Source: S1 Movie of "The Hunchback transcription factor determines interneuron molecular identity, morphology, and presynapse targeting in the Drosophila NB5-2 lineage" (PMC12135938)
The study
The authors use a split-Gal4 line to prolong Hunchback expression in one embryonic neural progenitor, NB5-2, and its progeny, and test what this does to the identity of the neurons, their shape, where they place presynapses, and larval behavior.

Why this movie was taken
It is the control for the behavior experiment. One first-instar larva (0-3 h after hatching per the caption; the methods say 4-6 h), genotype NB5-2 > GFP without added Hunchback, crawls freely on a 1.2% agar sheet on a FIM recording table. Single panel, grayscale: the whole larva is bright on a black background; the GFP is not the signal being followed. The printed label reads "NB5-2 Control" and fades at the end. Recorded at 125 fps and saved at 25 fps; the caption says playback is accelerated 150% from real time. No clock or scale bar is visible in the first and last frames.

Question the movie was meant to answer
How does a control larva move over the agar, in path, speed and body bending, as a baseline for comparison with larvae given prolonged Hunchback?

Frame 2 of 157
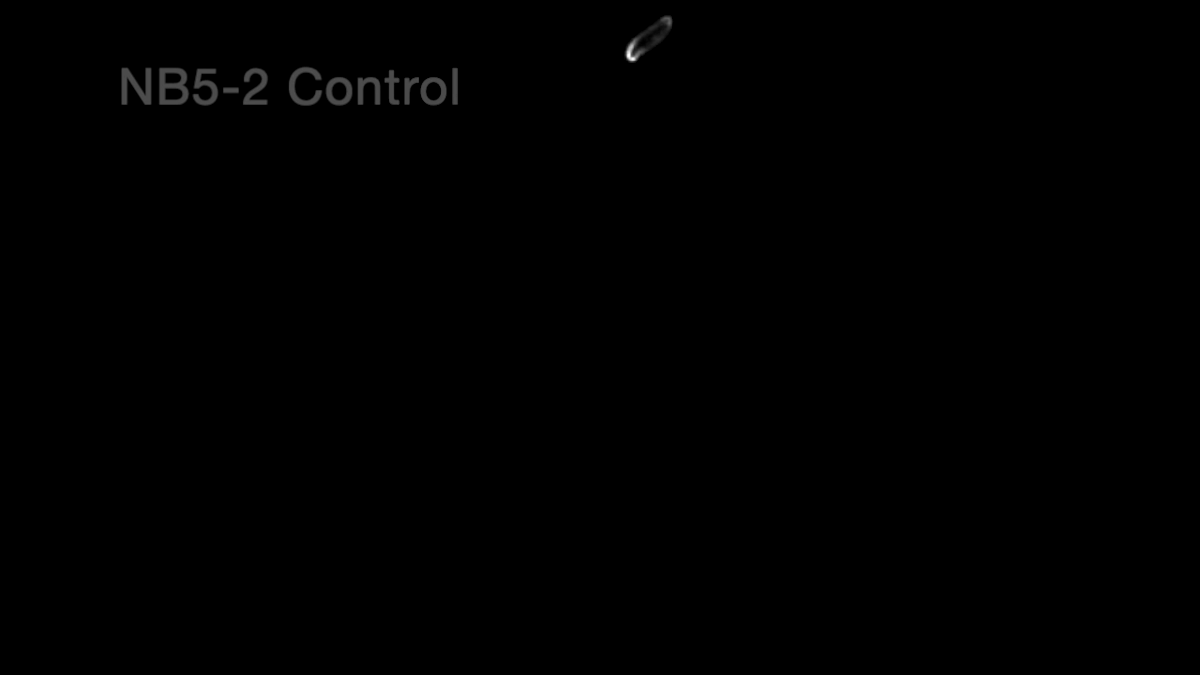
A newly hatched Drosophila larva crawls by passing waves of muscle contraction along its segmented body wall. In forward crawling, as known from other work, the wave starts at the tail and runs to the head. Each segment contracts on left and right together, lifts and moves forward, while the others grip the substrate. Motor neurons and interneurons in the ventral nerve cord time this sequence, and stretch-sensitive neurons in the body wall feed back to it. Turns come from stronger contraction on one side, mostly in the front segments.

NB5-2 is a neural progenitor repeated in each half-segment of the cord, and its progeny contribute to these circuits. Hunchback normally marks the early-born neurons of such lineages. Here its timing is left unaltered, so the larva's path, speed and bending give the baseline for animals with prolonged Hunchback.

The larva now lies extended and almost straight, with only a slight curve, so no strong one-sided contraction is bending it. In FIM, brightness largely reports contact with the agar, so the brighter end and rim are probably pressed most firmly against it. A single frame cannot show which end is the head, or whether a wave is under way.

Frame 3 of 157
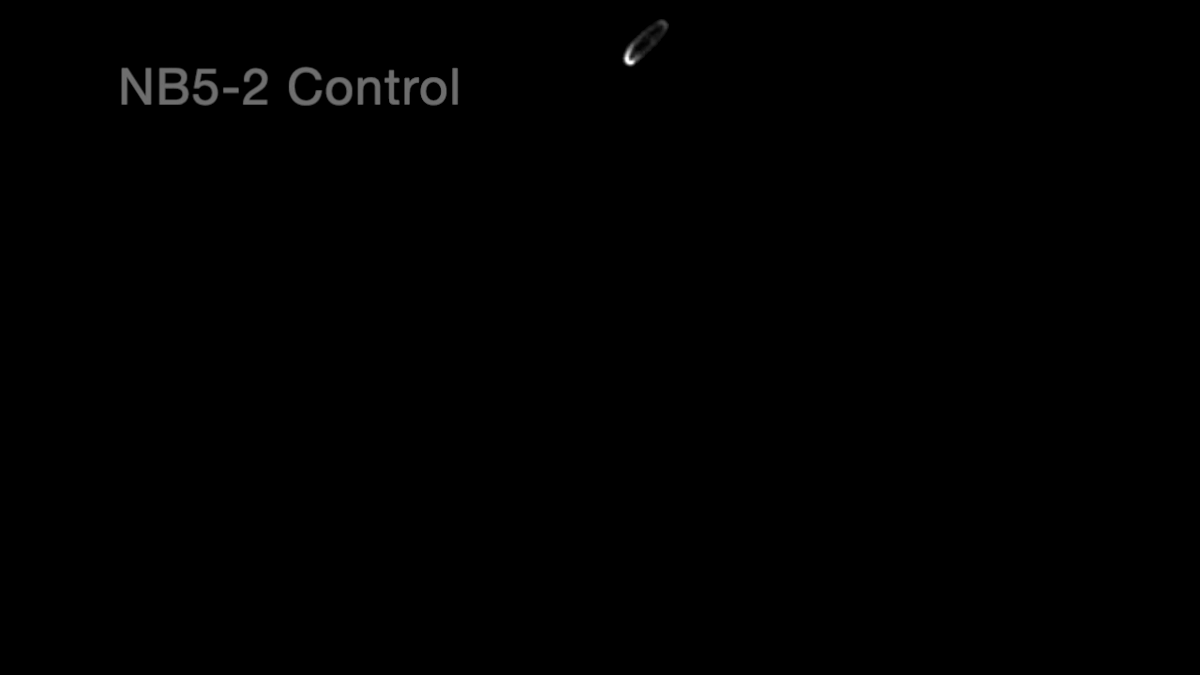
The larva is travelling along its own long axis, with the brightly outlined end in front. Both ends have advanced by a similar small amount, up to about a tenth of a body length, and the overall length has hardly changed. This makes the leading end probably the head and the movement forward crawling, although one step cannot exclude a backward wave led by the tail.

In other studies of larval crawling, the tail, gut and head move forward almost together at the start of a stride, before the contraction wave passes through the middle segments. The matched advance of the two ends would fit that phase, but no wave can be resolved within the body here, so this remains a guess.

The slight curve has eased and the body is a little straighter, consistent with left and right muscles contracting about equally and the larva holding its heading.

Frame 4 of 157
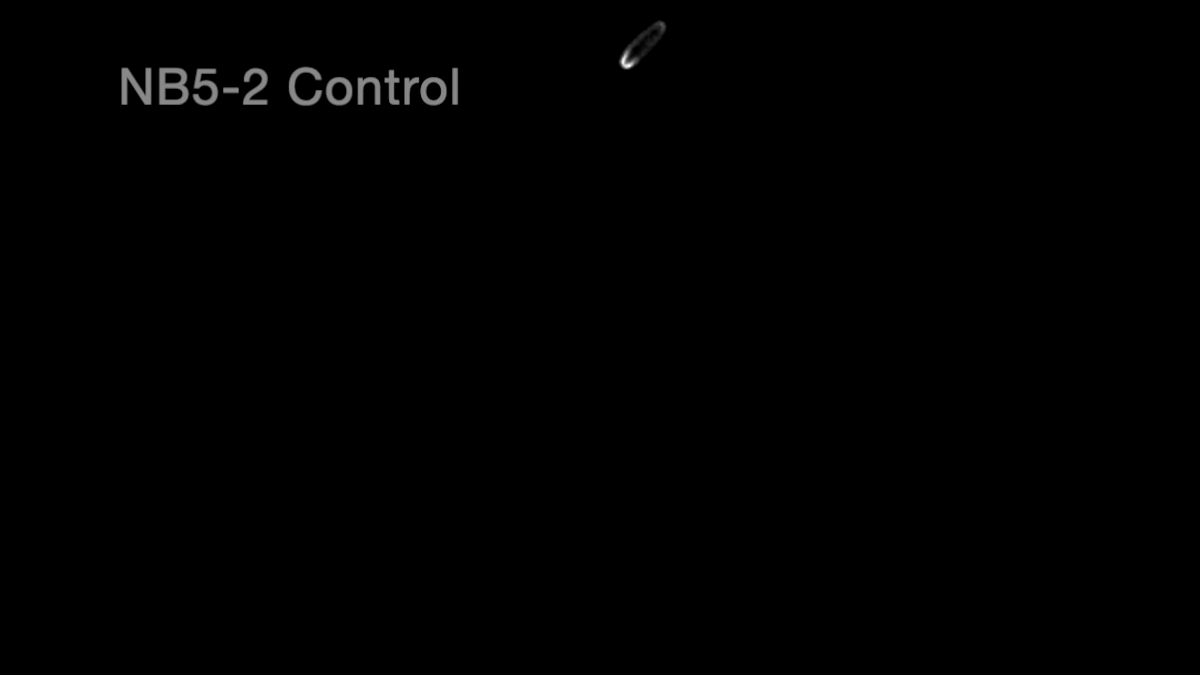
The larva keeps crawling on the same heading, with the brightly outlined end again in front. A second step in the same direction favours forward crawling, though it still does not prove which end is the head.

The leading end has advanced slightly more than the trailing end, so the body looks a few percent longer, close to the limit of what can be measured here. If real, this probably means the front segments are extending while the rear grips the agar. In other studies of forward crawling, the front lengthens as its muscles relax after the contraction wave and body fluid pressure pushes it out. The earlier matched advance of both ends did not continue, which would fit a later part of the stride, but no wave is visible inside the body.

The body remains almost straight, so there is no sign of the one-sided contraction that would start a turn.

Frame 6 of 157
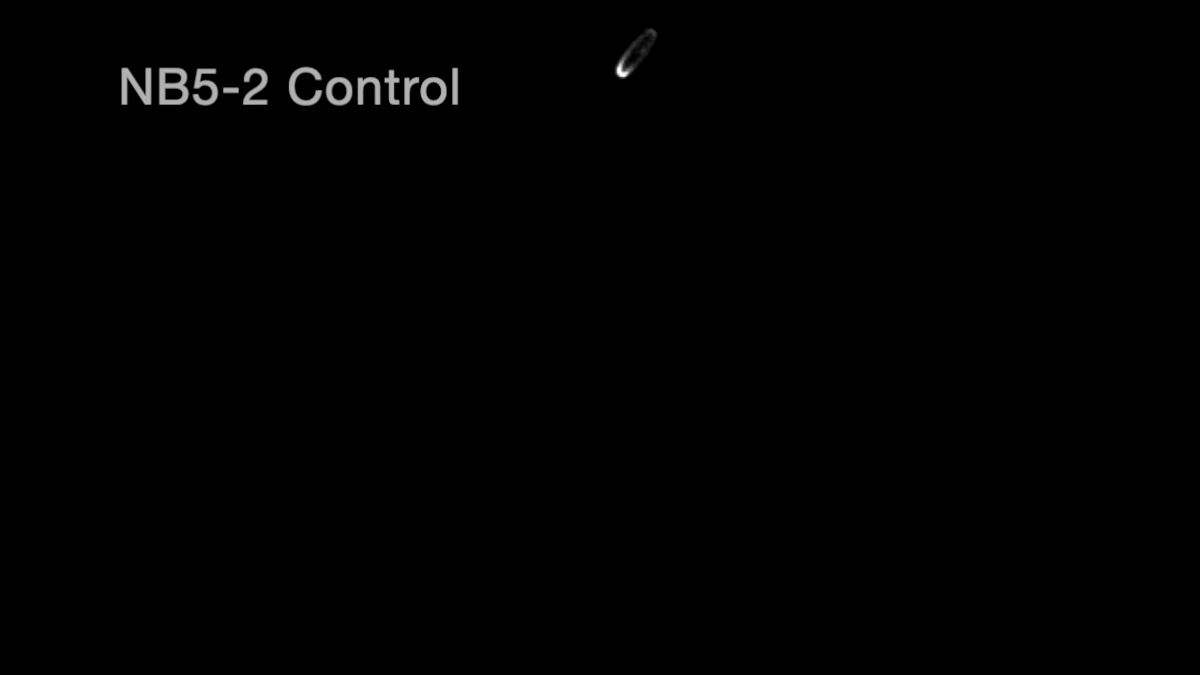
The larva now draws its rear up toward its front, as a crawler must after reaching forward. The trailing end advances a little more than the leading end, and the body shortens by about five percent, undoing the slight lengthening seen before. Nearly all of this advance comes in the first half of the interval, after which the animal almost stops. That start-and-stop progress fits strides separated by moments of grip, although no contraction wave is visible inside the body.

Shortening probably means that rear segments contract and release the agar while the front holds. The leading end brightens at its tip and along one flank, consistent with firmer contact there, though FIM brightness does not measure force.

The body axis also swings by a few degrees because the front moves slightly off the old line. Slightly stronger contraction on one side of the front segments could produce this, but passive slip on the agar could too. It is a small steering change, without the sharp bend of a full turn.

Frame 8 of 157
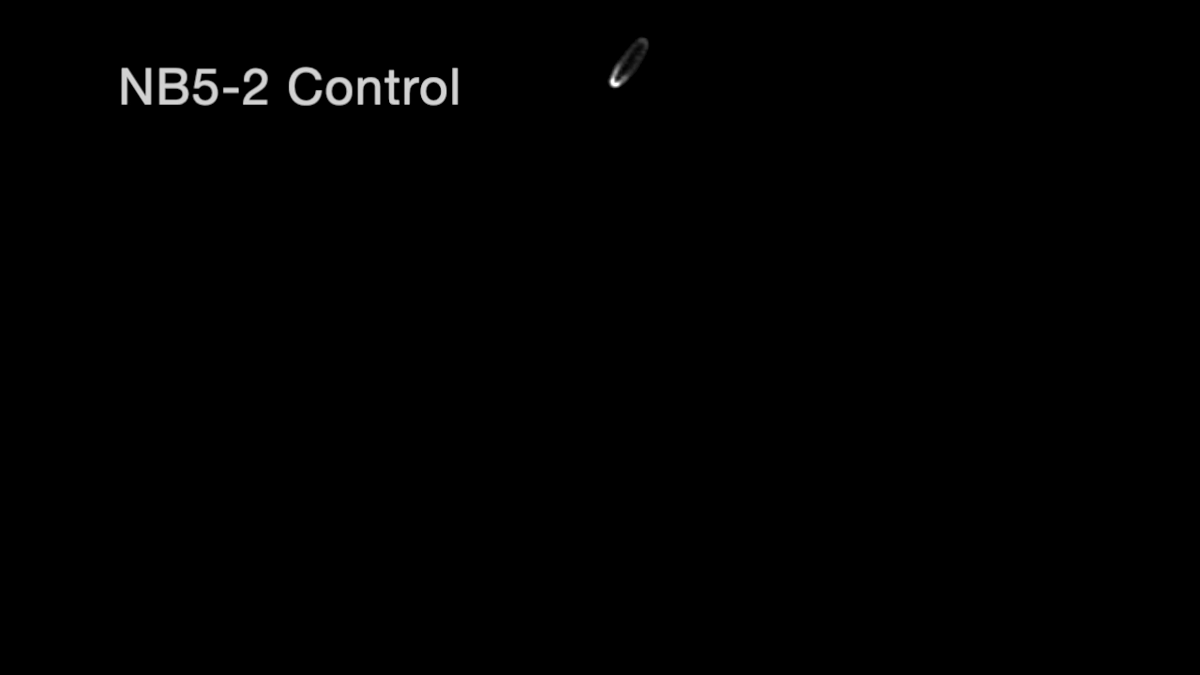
The larva has taken another step along almost the same heading. Both ends advance by about a fifth of a body length, while total length and body axis stay nearly constant. The shortening seen before therefore did not continue. Matched displacement of both ends fits forward crawling in which rear shortening is offset by extension ahead, probably as fluid and gut are carried forward. In other studies, one larval stride covers a similar fraction of body length, so this could be close to one stride, but no contraction wave can be followed.

Nearly all the advance again comes first, followed by almost no displacement. This could be a pause while the segments grip, but the repeated pattern could also come from uneven frame timing, so the earlier stride-and-grip reading is less secure.

The leading tip looks dimmer than before, consistent with lighter or smaller contact there. The small steering change has not grown into a turn, which suggests left and right muscles remain nearly balanced.

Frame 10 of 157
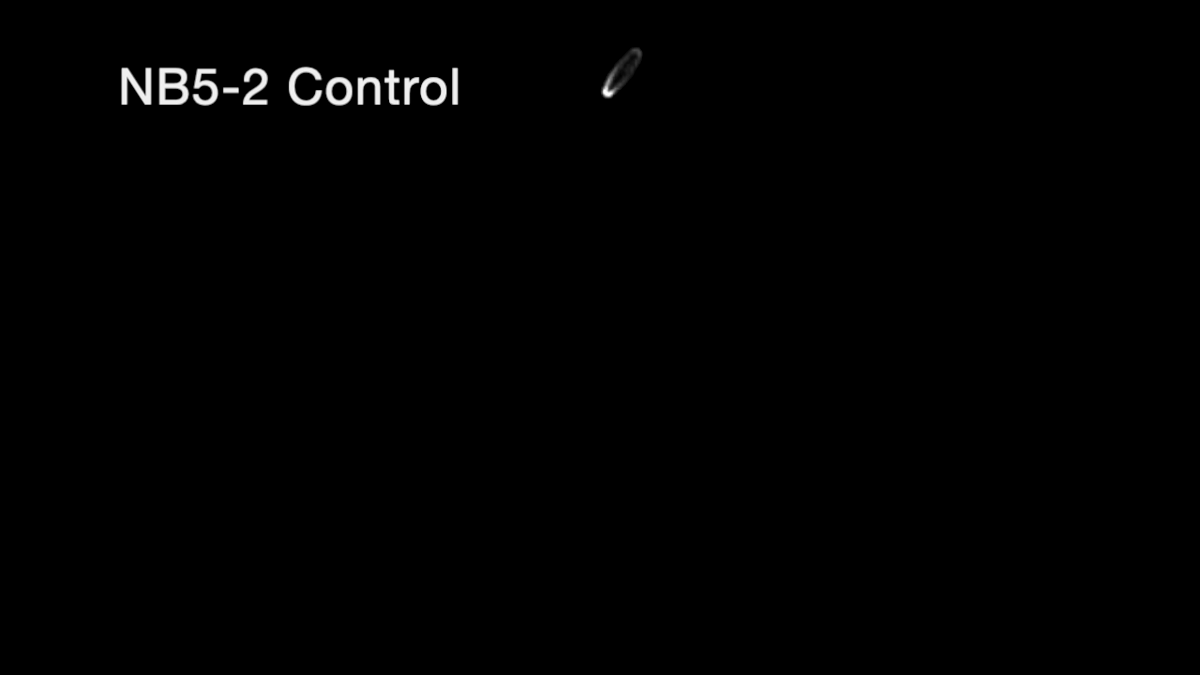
The larva advances again by about a fifth of its body length, this time reaching first and then gathering its rear. The leading end moves farther than the trailing end, lengthening the body by roughly five percent. The leading end then holds almost still while the trailing end creeps forward, returning the body to about its earlier length. These length changes are near the measurement limit, but their order fits front segments extending before rear muscles shorten against a fixed front.

In other studies, larvae anchor the front with mouth hooks while the tail is pulled up; neither hooks nor a contraction wave can be resolved here. The leading tip stays bright while it holds, consistent with close contact with the agar. The small movement of the rear alone suggests that this slow phase is not just a repeated frame, though uneven frame timing may still exaggerate it.

The heading is unchanged, so left and right contractions probably remain balanced.

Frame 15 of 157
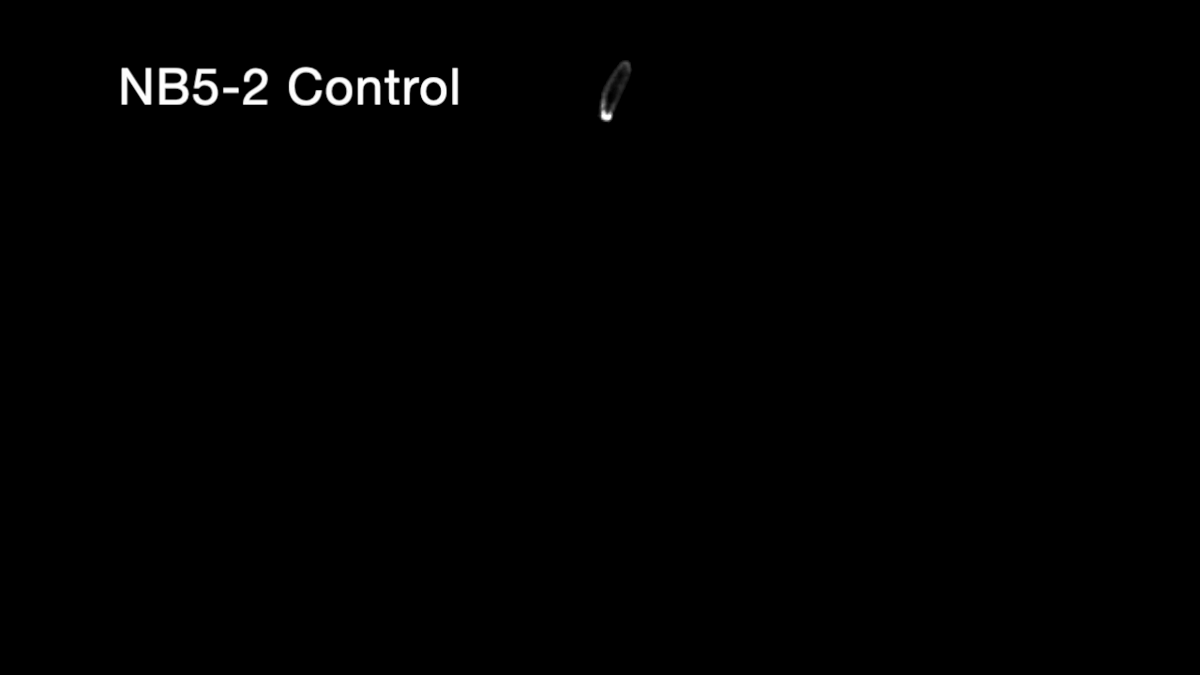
The larva now steers and slows as it does so, bending its front first and then bringing the rest of its body onto the new heading. The leading segments swing away from the old line while the rear still lies along it, so the body briefly forms a shallow arc. It then largely straightens, with its axis turned by roughly 15 degrees. Stronger contraction on the inner side of the front segments probably makes the bend, replacing the left-right balance inferred earlier. Bending that starts at the leading end strengthens the case that this end is the head.

Forward movement does not stop for the turn, but the pace falls to roughly half while the bend is strongest, and the quick steps seen before are missing. Only in the last frame step does the body lengthen and move on quickly. Over the whole interval the head advances by over a third of a body length and the tail by about a quarter. Crawling waves probably weaken or slow during the bend and then resume, although brief irregular frame timing could add to this. In other studies, drops in crawling speed tend to accompany large head sweeps, while gentler bending can continue without a pause (PMC5117870).

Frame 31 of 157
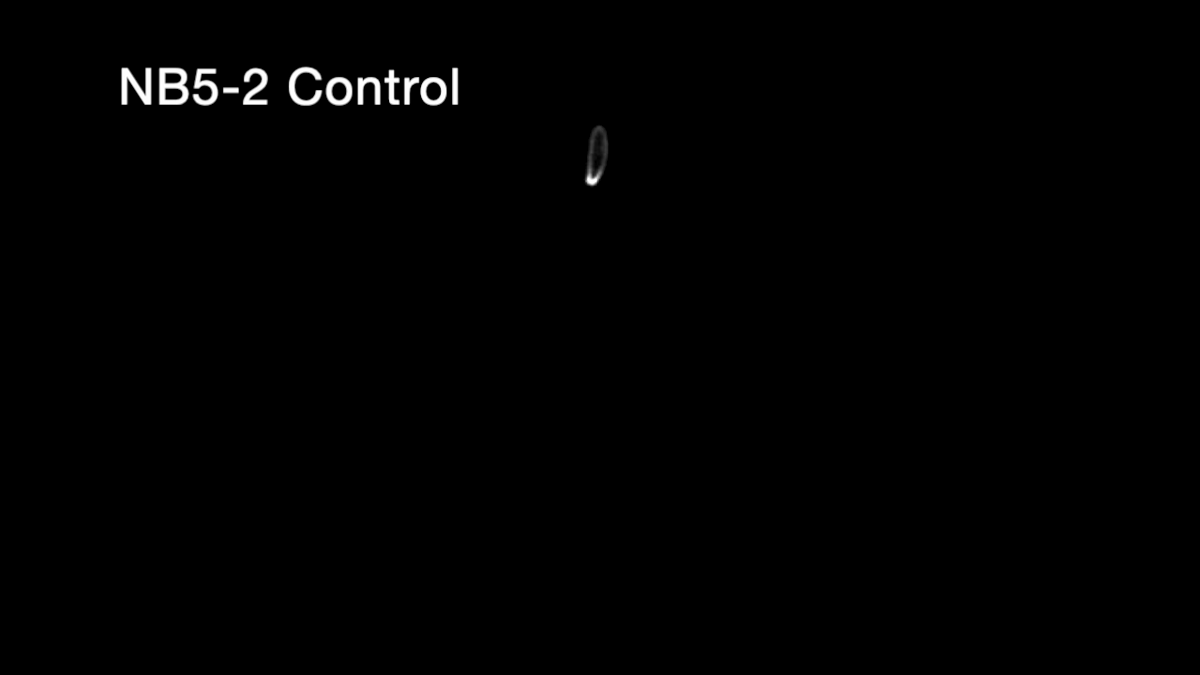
The larva crosses about one body length in sustained crawling, while its front segments bend first to one side and then to the other. Head and tail each advance about 1.0 to 1.1 body lengths. At the earlier step of about a fifth of a body length, this would take five or six strides. Quick advances still alternate with near-stillness every two or three frames, so the earlier stop-and-go is a continuing feature of the crawl. Length rises and falls by up to about 8 percent in the same short rhythm: the head often gains in one step and the tail catches up in the next. That offset between the two ends fits front extension followed by rear pull-up, and frame timing alone would not produce it.

The body axis rotates gradually by about 14 degrees. Partway through, the body forms a shallow arc as the head swings toward the new heading and the rear follows, with the pace only slightly reduced. By the end the head tip points back the other way, with bright contact at the tip and along one flank. Probably the stronger front contraction shifts from one side to the other, giving small steering corrections; uneven grip could contribute.

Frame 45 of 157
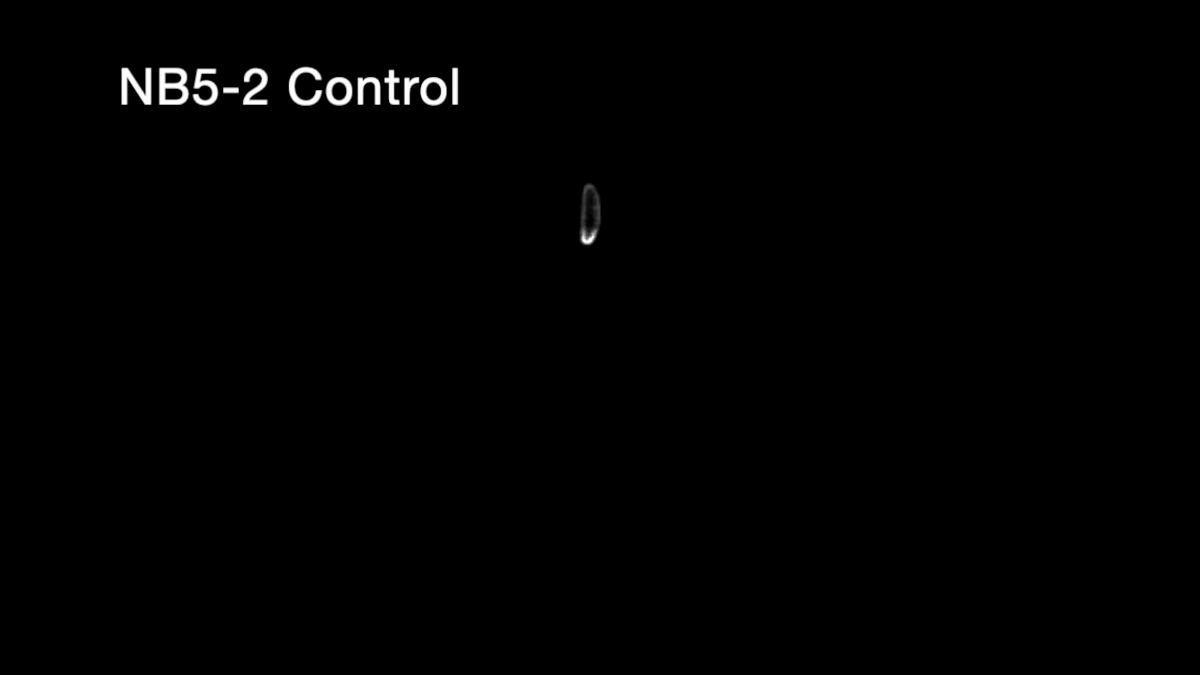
The larva keeps crawling forward, covering a little under one more body length at nearly its earlier average pace, so the wave-generating circuits probably keep cycling steadily. Head and tail end up equally far ahead, but not in step throughout. Several times the head gains on the tail in one step and the body lengthens by about 5 to 8 percent; the tail then catches up and the body is short again within a frame or two. This fits repeated strides, with front segments pushed out before the rear is pulled up, though the wave inside any one stride cannot be followed.

The rear falls in line with the head's last small correction, tilting the axis by a few degrees, and the axis then swings back past its starting angle. These deviations largely cancel, leaving a nearly straight path, probably through small alternating left-right differences in front-segment contraction.

Contact at the head shifts from tip and flank to a compact patch, then spreads along one flank again. Probably the front segments lift and re-grip as the larva strides, though a slight roll of the body could also move the contact.

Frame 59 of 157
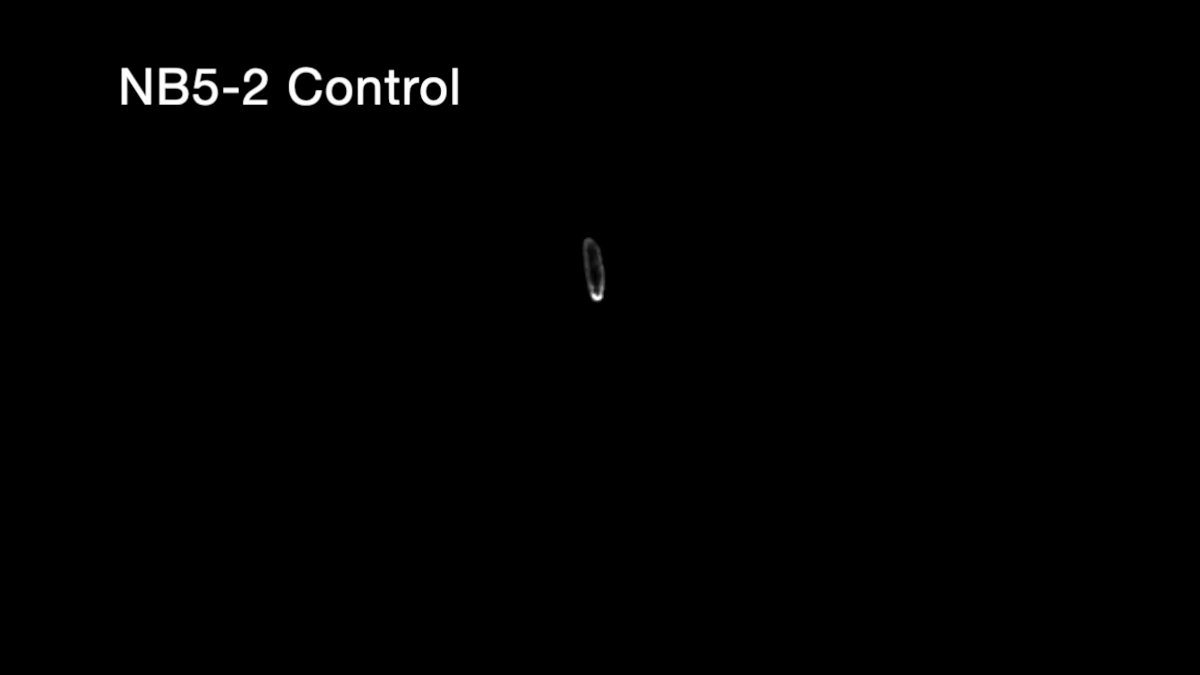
The larva reverses a small bend in its front segments and slows while doing so. Early in the interval the head tip crosses from one side of the body line to the other, and the concave flank switches with it. The stronger front contraction has therefore probably changed sides. Around this switch the pace falls to about half, as it did in the first turn. The rear then falls into line over the rest of the interval and the body nearly straightens, its axis turned by about 11 degrees.

Full pace returns as the body straightens. Head and tail both step forward in quick bursts separated by near-stillness, and the body lengthens and shortens by up to about 5 percent as the tail catches up with the head. Over the whole interval the head covers about 0.9 body lengths and the tail slightly less. This fits repeated cycles of front extension and rear pull-up. The temporary slowing suggests that crawling waves are weakened or delayed while the front swings across.

Contact at the head narrows from tip and flank to a compact tip patch as the bend reverses, probably because the flank that had been pressed down is released.

